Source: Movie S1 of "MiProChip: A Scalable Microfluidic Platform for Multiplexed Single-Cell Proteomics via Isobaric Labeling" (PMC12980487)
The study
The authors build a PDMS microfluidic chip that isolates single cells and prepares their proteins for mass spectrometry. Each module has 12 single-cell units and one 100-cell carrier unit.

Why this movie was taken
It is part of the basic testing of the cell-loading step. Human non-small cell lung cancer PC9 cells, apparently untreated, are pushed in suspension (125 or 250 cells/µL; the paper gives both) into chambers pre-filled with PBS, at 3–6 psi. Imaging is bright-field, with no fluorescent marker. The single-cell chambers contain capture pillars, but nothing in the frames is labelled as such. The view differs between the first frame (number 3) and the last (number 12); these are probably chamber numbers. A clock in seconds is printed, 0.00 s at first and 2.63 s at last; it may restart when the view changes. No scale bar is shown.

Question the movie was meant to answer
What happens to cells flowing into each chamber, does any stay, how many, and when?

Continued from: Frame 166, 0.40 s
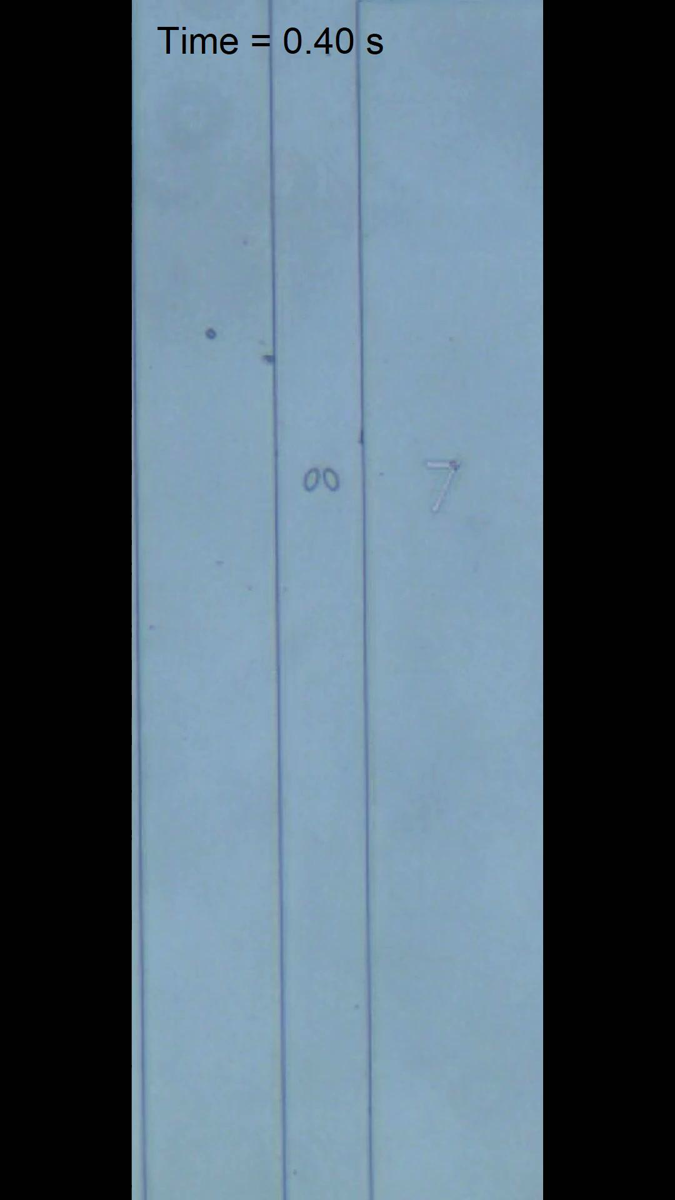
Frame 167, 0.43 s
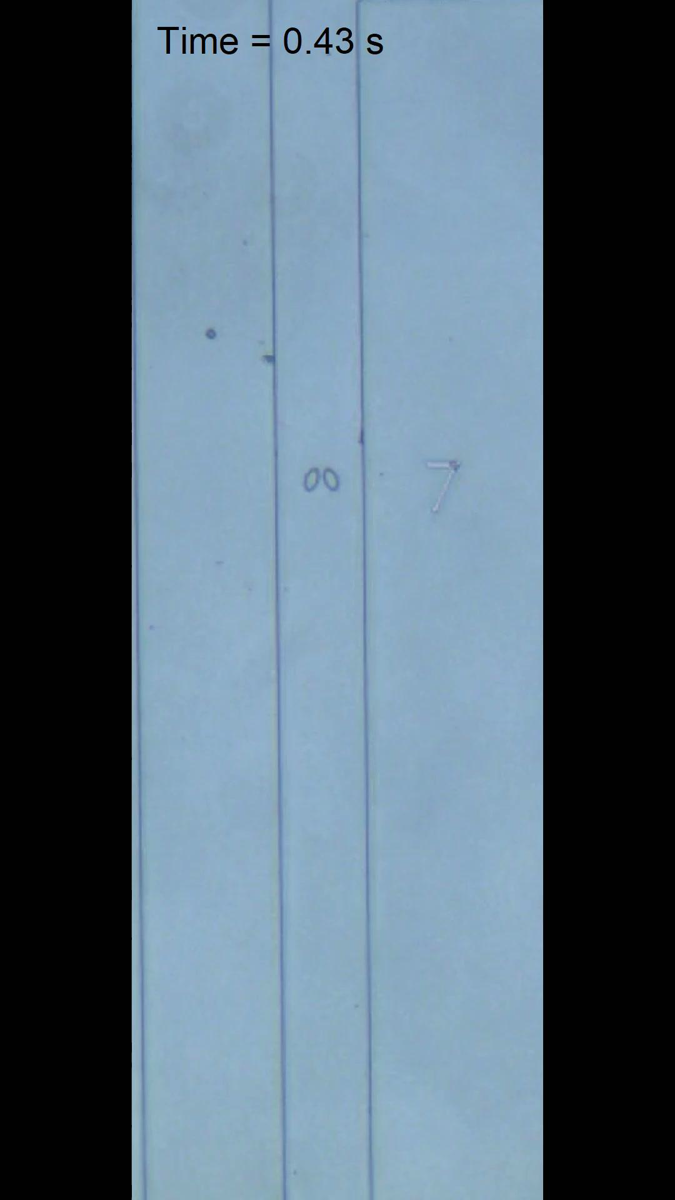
The third chamber did not visibly change in this 0.03 s step: no PC9 cell sits in the mouth or gap of the chamber 7 pillars, and none is recognisable in the channel on either side of them. The rounded body outside the channel and the fleck on its wall also stay exactly where they were, so neither is being carried by fluid.

The trap therefore remains untested here, and the empty pillars most likely reflect that no cell has yet been delivered, not that one failed to lodge. So short a step adds almost nothing on its own, because a dilute suspension should leave most moments without a cell in view. With nothing moving in the channel, the frames still cannot separate flowing, cell-free PBS from still fluid.

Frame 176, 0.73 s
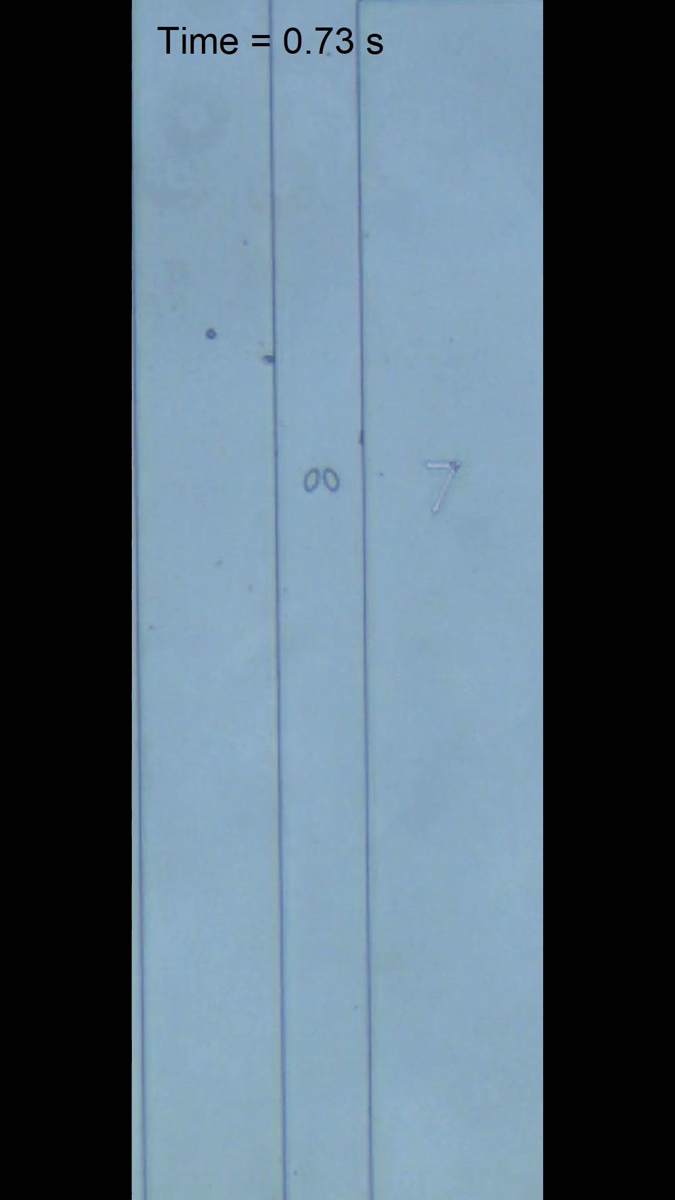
The third chamber is still waiting for a PC9 cell. Its pillar mouth and gap stay empty from 0.43 to 0.73 s, and no intact cell can be recognised anywhere in the channel. A faint dark mark beyond the pillars' narrow end, partly hidden by the printed clock, has been in the same place since the start of this trial, so it is debris fixed to the chip rather than a cell in transit.

The wait is still shorter than in the first two chambers, where the traps filled after 1.20 s, so sparse cell delivery remains the simplest explanation. The trap's ability to hold a cell is untested here. The rounded body outside the channel stays fixed, which further supports it being stuck debris, or possibly a stray cell in still fluid, rather than part of the supply to these pillars. Flow inside the channel remains undemonstrated.

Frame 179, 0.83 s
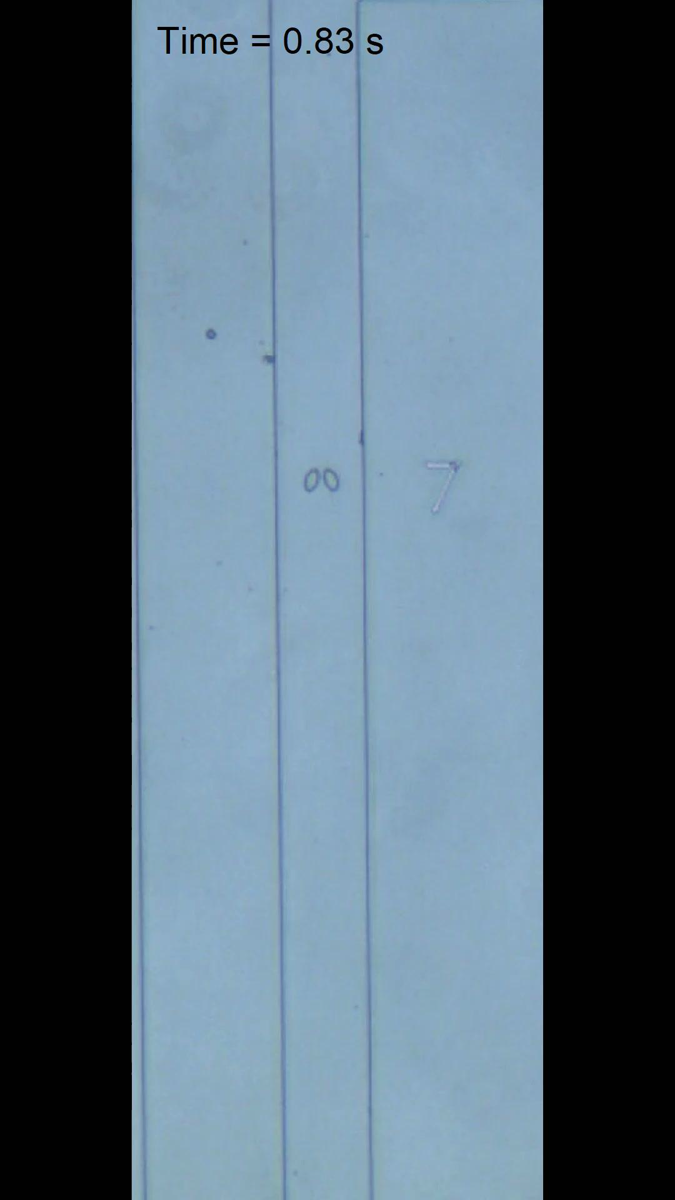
The third chamber is still waiting for a PC9 cell: from 0.73 to 0.83 s the mouth and gap of the chamber 7 pillars stay empty, and no intact cell enters or crosses the visible channel. The small speck near the channel wall on the mouth side keeps its place, so it is probably stuck debris, not a cell being delivered, and the fixed mark beyond the narrow end has not moved either.

With no cell pressed against the pillars, neither drag nor cell stiffness has yet been tested here. Sparse delivery remains the simplest explanation for the wait, but still fluid would look the same.

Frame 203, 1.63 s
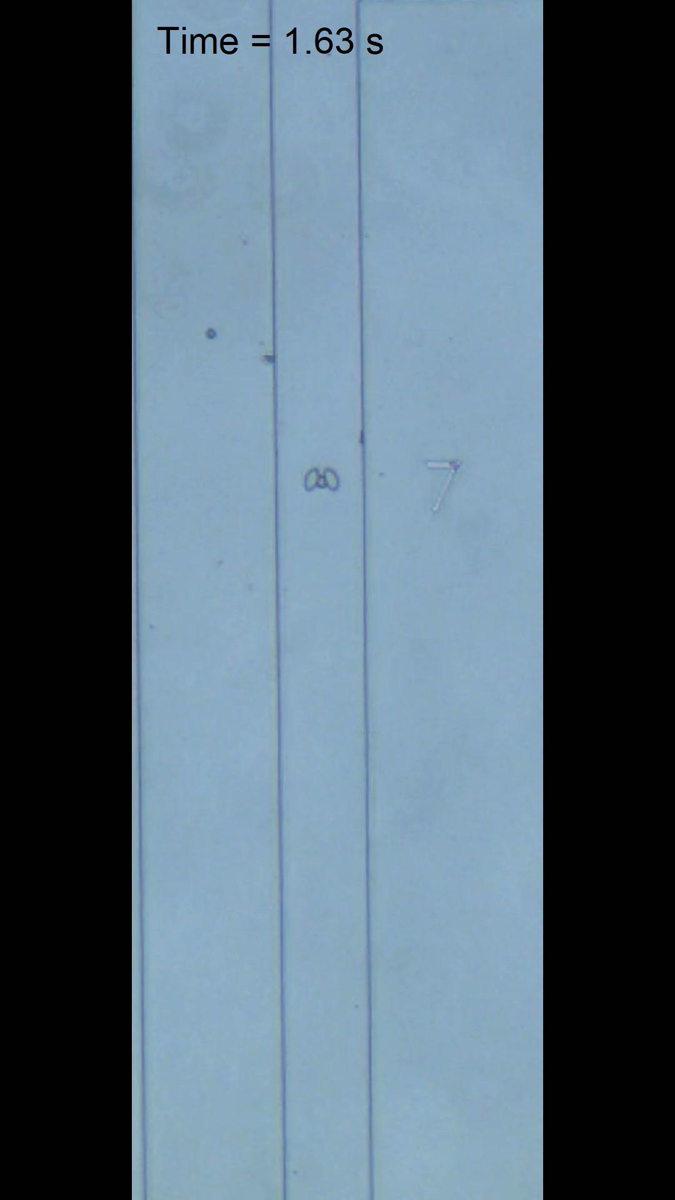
The third chamber has now probably captured its PC9 cell: the pillar mouth is empty at 0.87 s, holds a small body at 0.90 s, and keeps it through 1.63 s, about 0.73 s of holding. Measured against the pillars, the cell edges toward the narrow end by roughly a fifteenth of a cell diameter, nearly all of it in the first 0.3–0.4 s, and then stops. That is close to the limit of resolution, but it looks like a soft cell settling under drag until its cortex and nucleus, too stiff to pass quickly, balance the load.

This arrival rules out still fluid as the reason for the whole wait. No cell was in view at 0.87 s, so if it came from the mouth side, it crossed more than forty of its own diameters in about 0.07 s, far too fast for adhesion to matter. The trap filled sooner than the other two, as irregular delivery from a dilute suspension would allow. At 1.57–1.60 s a second, fainter rounded body of about cell size, probably another cell, lies beyond the narrow end, off the midline, and is gone by 1.63 s. If flow runs from the mouth, as tracked in chamber 3, it had just passed the occupied pillars without dislodging or joining the seated cell, though the passage itself fell between images.

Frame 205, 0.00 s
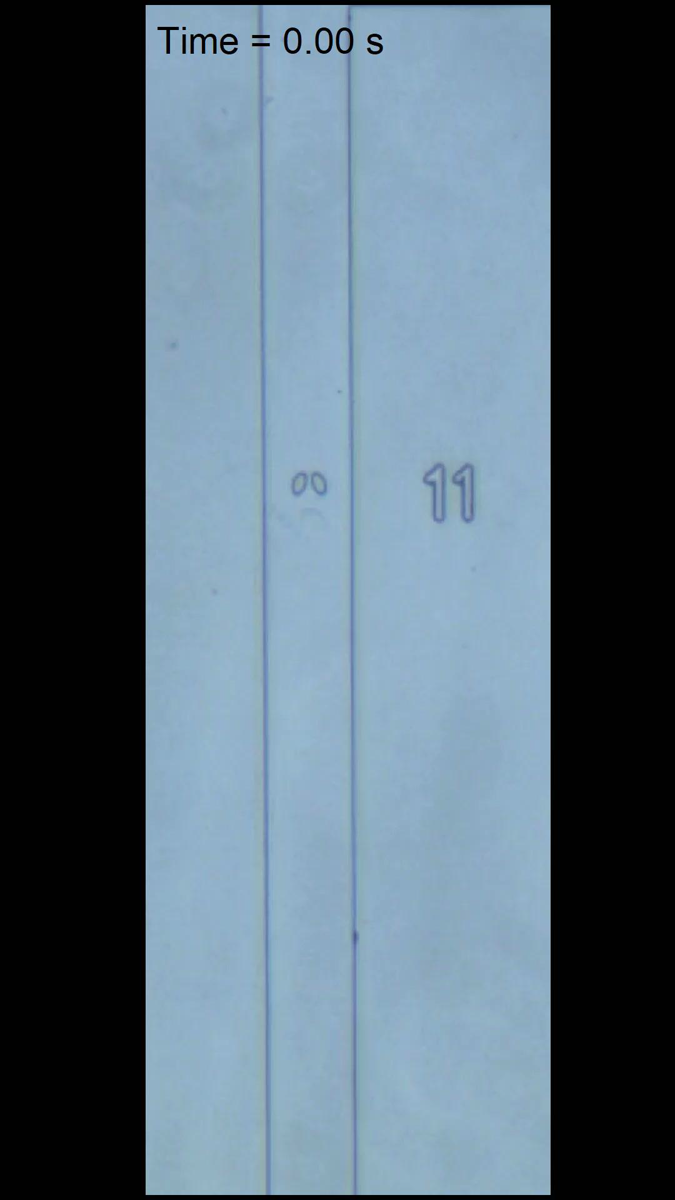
The movie now begins a fourth capture trial, in a chamber clearly marked 11, with an empty trap waiting for a PC9 cell. The chamber 7 cell was not lost: it was still seated in its pillar mouth at 1.67 s, about 0.77 s after it was first seen there, and its later fate is not shown.

The new pillars have a clear gap with no compact body in it, and no intact cell is recognisable along the channel. A faint curved mark lies just outside the mouth, but it lacks the small, well-defined outline of the seated cells, so it is probably residue or an optical ghost; a cell out of focus is less likely. Whether it drifts would help decide. With nothing pressed against the pillars, drag and cell stiffness are untested here, and one frame cannot show flow.

The second chamber's label also read as probably 11, but its print and its fixed debris differ from these, so this is a separate trap, perhaps the same-numbered unit of another module.

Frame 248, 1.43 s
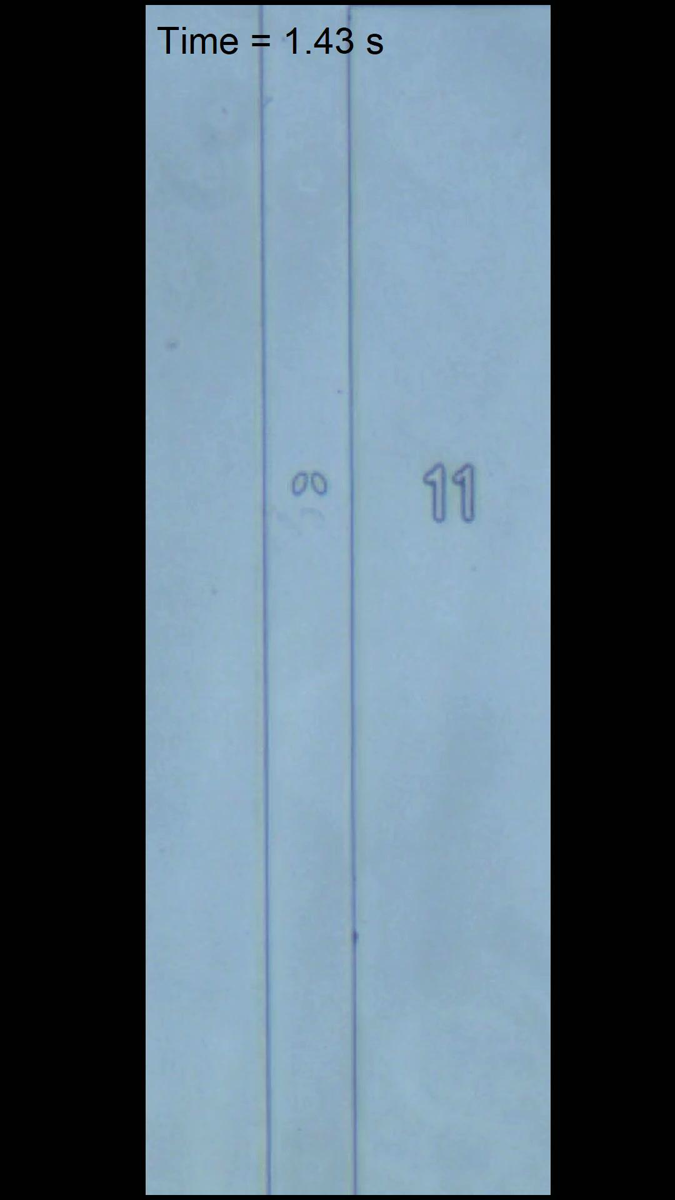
The fourth chamber is still waiting for a PC9 cell. The mouth and gap of its pillars stay empty from 0.00 to 1.43 s, and no intact cell is recognisable along the channel. By this time chambers 3 and 7 had each gained a cell, but arrivals from a dilute suspension should scatter by chance, so this wait more likely reflects supply than a weak trap. A cell crossing the view in about 0.1 s could also have passed unseen. If so, it missed or slipped through the open trap, and these frames cannot exclude that.

The faint curved mark outside the mouth neither drifts nor sharpens into a rounded body. That favours residue or an optical ghost over an out-of-focus cell, which drag should have carried into the pillars if fluid is moving. No moving body shows flow here, so the hold remains untested in this chamber.

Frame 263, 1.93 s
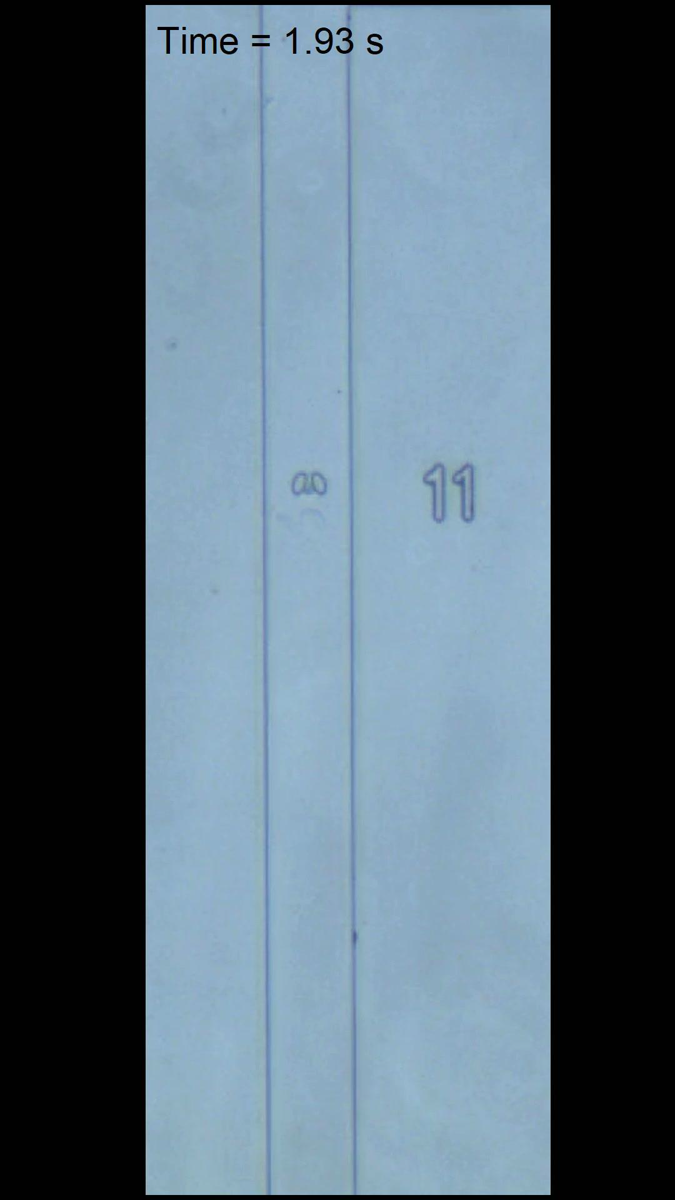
Chamber 11 has now probably captured a PC9 cell: a compact body fills the mouth between the pillars by 1.53 s, having been absent at 1.43 s, and stays there through 1.93 s. That is about 0.40 s of holding with no clear advance, again fitting drag balanced by a cortex and nucleus too stiff to pass.

The occupied trap then meets further bodies, probably cells, and keeps none. One lies just outside the mouth, near the midline, at 1.53 s and is gone by 1.60 s. At 1.67 s two more are on the mouth side, off the midline, one compact and one larger and uneven, perhaps a doublet. At 1.77 s a single body lies beyond the narrow end, and by 1.87 s the channel is clear. This order fits flow from mouth to narrow end, with at least one later body bypassing the seated cell, though its identity was not tracked. The close spacing of these bodies suggests cells can arrive in bursts, not only singly, making an already filled trap's refusal of extra cells useful.

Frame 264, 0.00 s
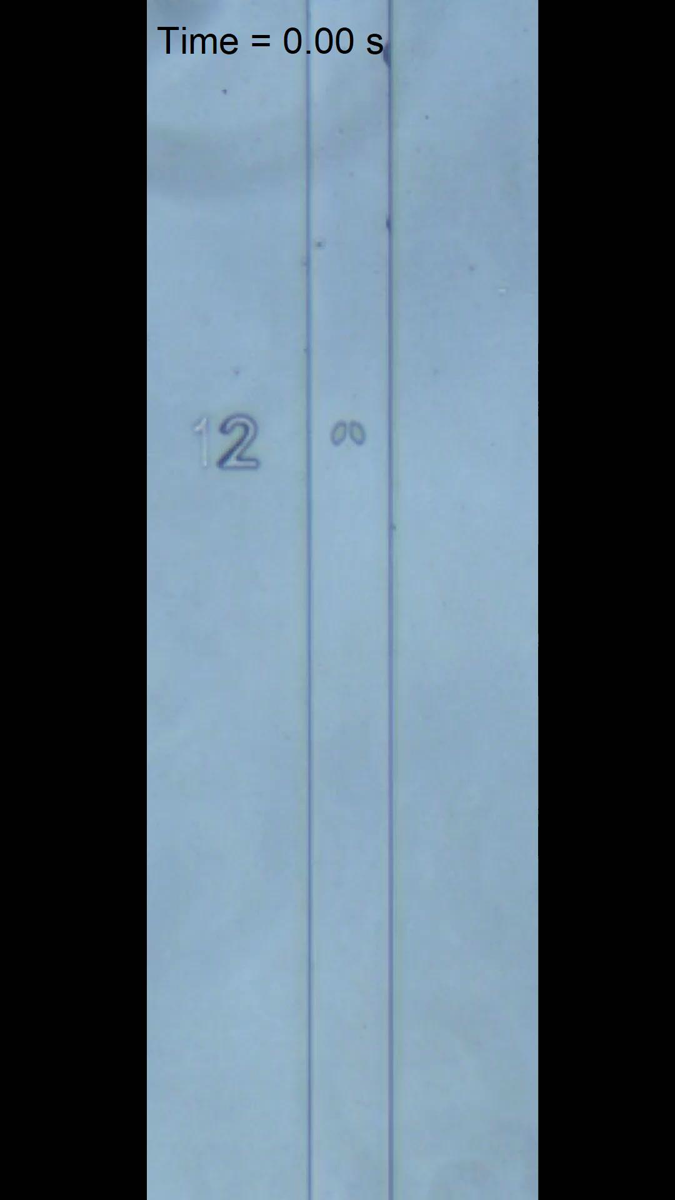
The movie now begins a fifth capture trial, in chamber 12, with an empty trap waiting for a PC9 cell. Chamber 11 did not lose its cell: it was still seated in the pillar mouth at 1.93 s, about 0.40 s after it was first recognised, and its later fate is not shown.

The new pillars stand with a clear gap and no compact body in their mouth, and no intact cell is recognisable on the mouth side of the channel. The specks beyond the narrow end and along the walls look smaller than the seated cells, so they are probably debris; staying put would support that. The curved mark near the chamber 11 trap has no counterpart here, so it was probably local residue or an optical effect rather than part of the trap design. Four traps have each probably held one cell so far, so this trial tests repeatability again. One frame cannot show flow.

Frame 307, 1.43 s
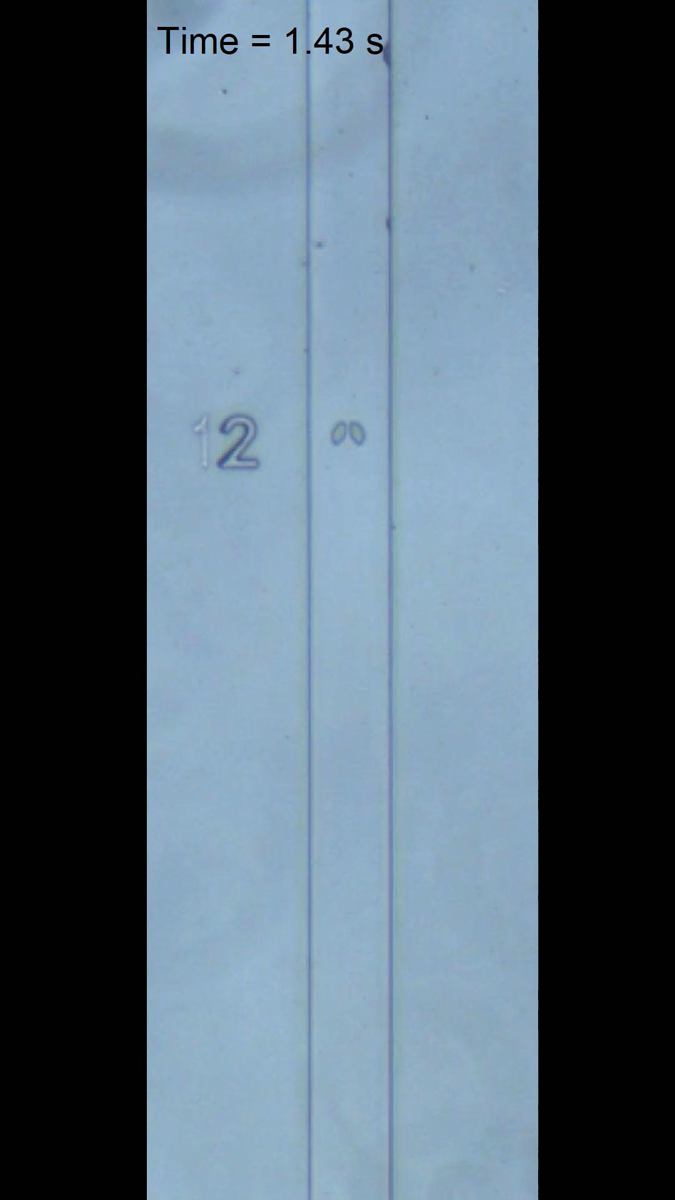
The fifth chamber is still waiting for a PC9 cell. The mouth and gap of the chamber 12 pillars stay empty from 0.00 to 1.43 s, and no intact cell is recognisable along the channel. The specks beyond the narrow end and along the walls hold their places, which supports debris fixed to the chip or lying outside the moving fluid. They therefore say nothing about flow, and a cell crossing in about 0.1 s could still have passed unseen.

With nothing pressed against these pillars, neither drag nor the stiffness of cortex and nucleus has been tested here. Sparse delivery remains the simplest reason for the wait. One caution applies to my earlier comparisons of waiting times: each clock restarts with its clip, and the clips may have been cut around a capture, so those times need not measure how often the suspension really delivers cells.

